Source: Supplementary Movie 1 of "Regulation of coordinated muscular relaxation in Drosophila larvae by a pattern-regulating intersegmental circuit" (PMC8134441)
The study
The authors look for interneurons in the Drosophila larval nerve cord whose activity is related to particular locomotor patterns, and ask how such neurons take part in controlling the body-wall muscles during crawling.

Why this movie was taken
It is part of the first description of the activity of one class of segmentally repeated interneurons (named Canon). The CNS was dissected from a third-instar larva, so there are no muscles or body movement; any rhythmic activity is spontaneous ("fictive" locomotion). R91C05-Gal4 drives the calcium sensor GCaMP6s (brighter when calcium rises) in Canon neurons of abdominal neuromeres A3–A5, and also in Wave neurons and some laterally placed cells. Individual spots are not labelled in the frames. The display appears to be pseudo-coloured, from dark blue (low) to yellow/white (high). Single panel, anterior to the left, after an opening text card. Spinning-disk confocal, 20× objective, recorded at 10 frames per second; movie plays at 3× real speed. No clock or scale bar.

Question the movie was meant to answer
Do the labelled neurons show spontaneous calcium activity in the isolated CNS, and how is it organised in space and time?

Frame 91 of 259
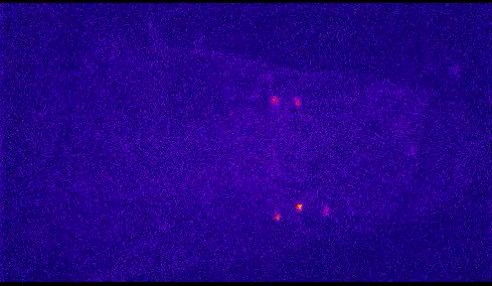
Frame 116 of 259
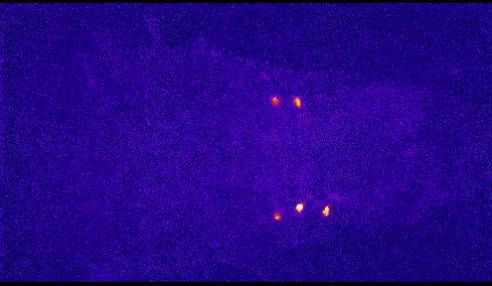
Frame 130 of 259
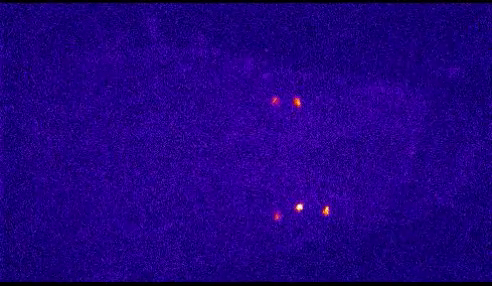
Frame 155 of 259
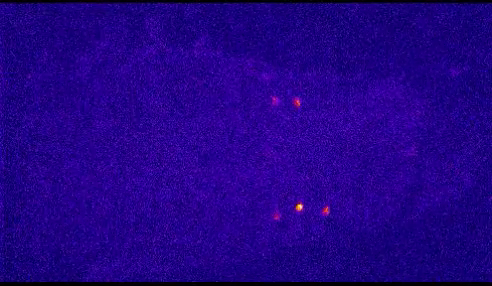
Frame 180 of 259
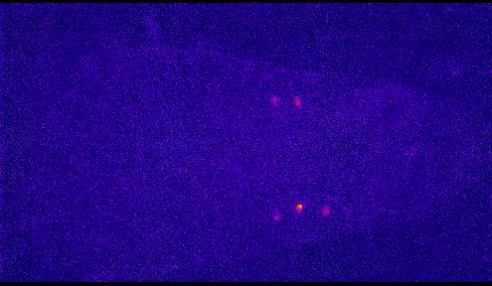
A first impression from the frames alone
Neuropil signal reaches each neuromere before its cell bodies and leaves sooner, in both waves. The frames show ladder-like GCaMP6s streaks spreading backward. Near the middle and posterior cells they brighten about 0.2–0.4 s before the bodies, and they return near background while the bodies still glow. If the streaks are dendrites of the local cell, the lead is ordinary input followed by slow somatic calcium. If they are axons of cells one neuromere farther anterior, they would be output from already active cells arriving in the next neuromere, the arrangement needed for these cells to help pass the wave on. The two readings predict different circuits, and this movie cannot separate them.

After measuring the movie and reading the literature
Nerve-fibre calcium can rise before cell-body calcium
In one recorded fly larval nerve cord, calcium signals among the fine branches of Canon neurons rose about 0.2–0.6 seconds before those in the matching cell bodies in both waves; a second movie shows this clearly in only one of two cells, and a slower cell-body response is the likeliest but untested reason.

What did not hold comes first. The early rise is clear in only one of two scorable cells in the paper's other usable movie, the early exit is not general, and the toxin test is inconclusive.

Canon neurons fire in a backward-travelling wave. The first reader noticed faint streaks between the cell-body rows that brighten before the bodies and dim before them, and asked whether they are local dendrites or axons of the cell in front.

In this movie the timing is real. The neuropil reached half-maximum before its somata in 6 of 6 neuromere-waves, by about 2 to 6 frames, roughly 0.2–0.6 s if one frame is 0.1 s. It also fell sooner in 6 of 6. But this is one preparation. The streaks are a tenth as bright as the somata, and a mixture including the preceding neuromere's signal describes them well, so haze may enlarge the lead. Saturation does not explain it.

Supplementary Movie 5 resolves neurites with a faster, membrane-bound sensor. In cell B the commissure rose first, the proximal neurite next and the soma last in 2 of 2 control waves, about 3–4 frames in all. Cell A had no reliable lead, and its commissure outlasted its soma by 4–6 frames. With Canon output blocked, B led its bottom soma in 2 of 2 waves but lagged an ambiguous top region in both, and A showed no lead.

The reader's second reading fails mainly on published anatomy: Canon axons cross in the anterior commissure and ascend, giving collaterals in front of the soma. In Movie 5 the tract between A and B rose after B's commissure in 2 of 2 control waves, as forward-running axons of posterior cells would, although one side is within error. In Movie 1 the tract ahead of column a rose slightly earlier than that column; a dim anterior cell may contribute, but I cannot prove it. Wave neurons are silent during Canon waves.

The most likely explanation is that neurites report activity before the soma of the same cell. The order in cell B is seen; the cause is untested. A simple low-pass model overshot the delay in 6 of 6 wave 1 regions. Canon cells also synapse on one another in the axon bundle, so axonal input remains possible, though unlikely.

The paper plots soma traces here and, in what I read, does not compare compartments. The nearest paper opened is a review of compartment calcium signals. What is left is a caution: Canon soma onsets in this movie may be late by an amount comparable to the 4–7 frames between neighbouring neuromeres.

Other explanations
1. Haze from the preceding active neuromere as sole cause of the Movie 1 lead: about 0.2; more likely as a contributor. For: mixture fit, dim neighbours, no lead in Movie 5 cell A. Against: lead on resolved neurites of cell B.
2. Input arriving in the Canon axon bundle (axo-axonic): about 0.07; see novel case.
3. Wave or lateral cells: about 0.06. Against: Wave axons flat during Canon waves (Supp. Fig. 7a), shown there for Canon waves in another preparation. The dim anterior soma is unidentified.
4. Saturation, drift or display: about 0.03. Against: unsaturated rings, no duplicates. 
5. Axons of the cell in front entering the next neuromere: about 0.02. Against: Canon axons ascend to T2, with collaterals only described anterior to the soma. Movie 5: the A–B tract rises after B's commissure in 2 of 2 control waves (115.4–116.8 vs 114.5; 267.1–267.9 vs 265.6) and falls later; one side is within about 1–1.5 standard errors. Counter-measurement: in Movie 1 the tract anterior to column a rises slightly before it (89.3 vs 90.4; 202.1 vs 202.3); the dim anterior cell may cause this, unproven.

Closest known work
Nearest opened: PMC6664352 (passages), a review stating that soma, axon and dendrite calcium report different events and that GCaMP6s is slower than GCaMP6f; general, not larval Canon cells. Left as new: the size of the lag in these Canon recordings, clear in 6 of 6 neuromere-waves of one blurred movie and in 1 of 2 resolved cells of another.
PMC8134441 (opened): same recordings and anatomy; no compartment lag.
PMC4559423 (opened, passages): larval GVLI neurons, strongest signal in dorsomedial neurites, neurite ROIs; no soma lag in the passages read.
PMC4637366 (opened, passages): isolated-CNS fictive waves in motor neurons; no soma/neurite comparison in the passages read.
PMC8390926 and PMC6572865: seen in search only, not opened.

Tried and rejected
Low-pass model from neuropil to soma: overshoots in 6 of 6 wave 1 ROIs, so not used as proof. Saturation as cause: rejected. Halo timing of bB was 1.7 frames later than core in wave 1 and 0.6 earlier in wave 2: inconsistent, not used. Setting the clock from Fig. 1b: spacing does not match. First Movie 5 control projection included title-card frames and was redone. TeTxLC as a decisive test: rejected because the two B soma ROIs disagree. My first submission gave too narrow a TeTxLC range for cell A and said the early exit mostly vanishes; both are corrected here. Searches found no direct match.

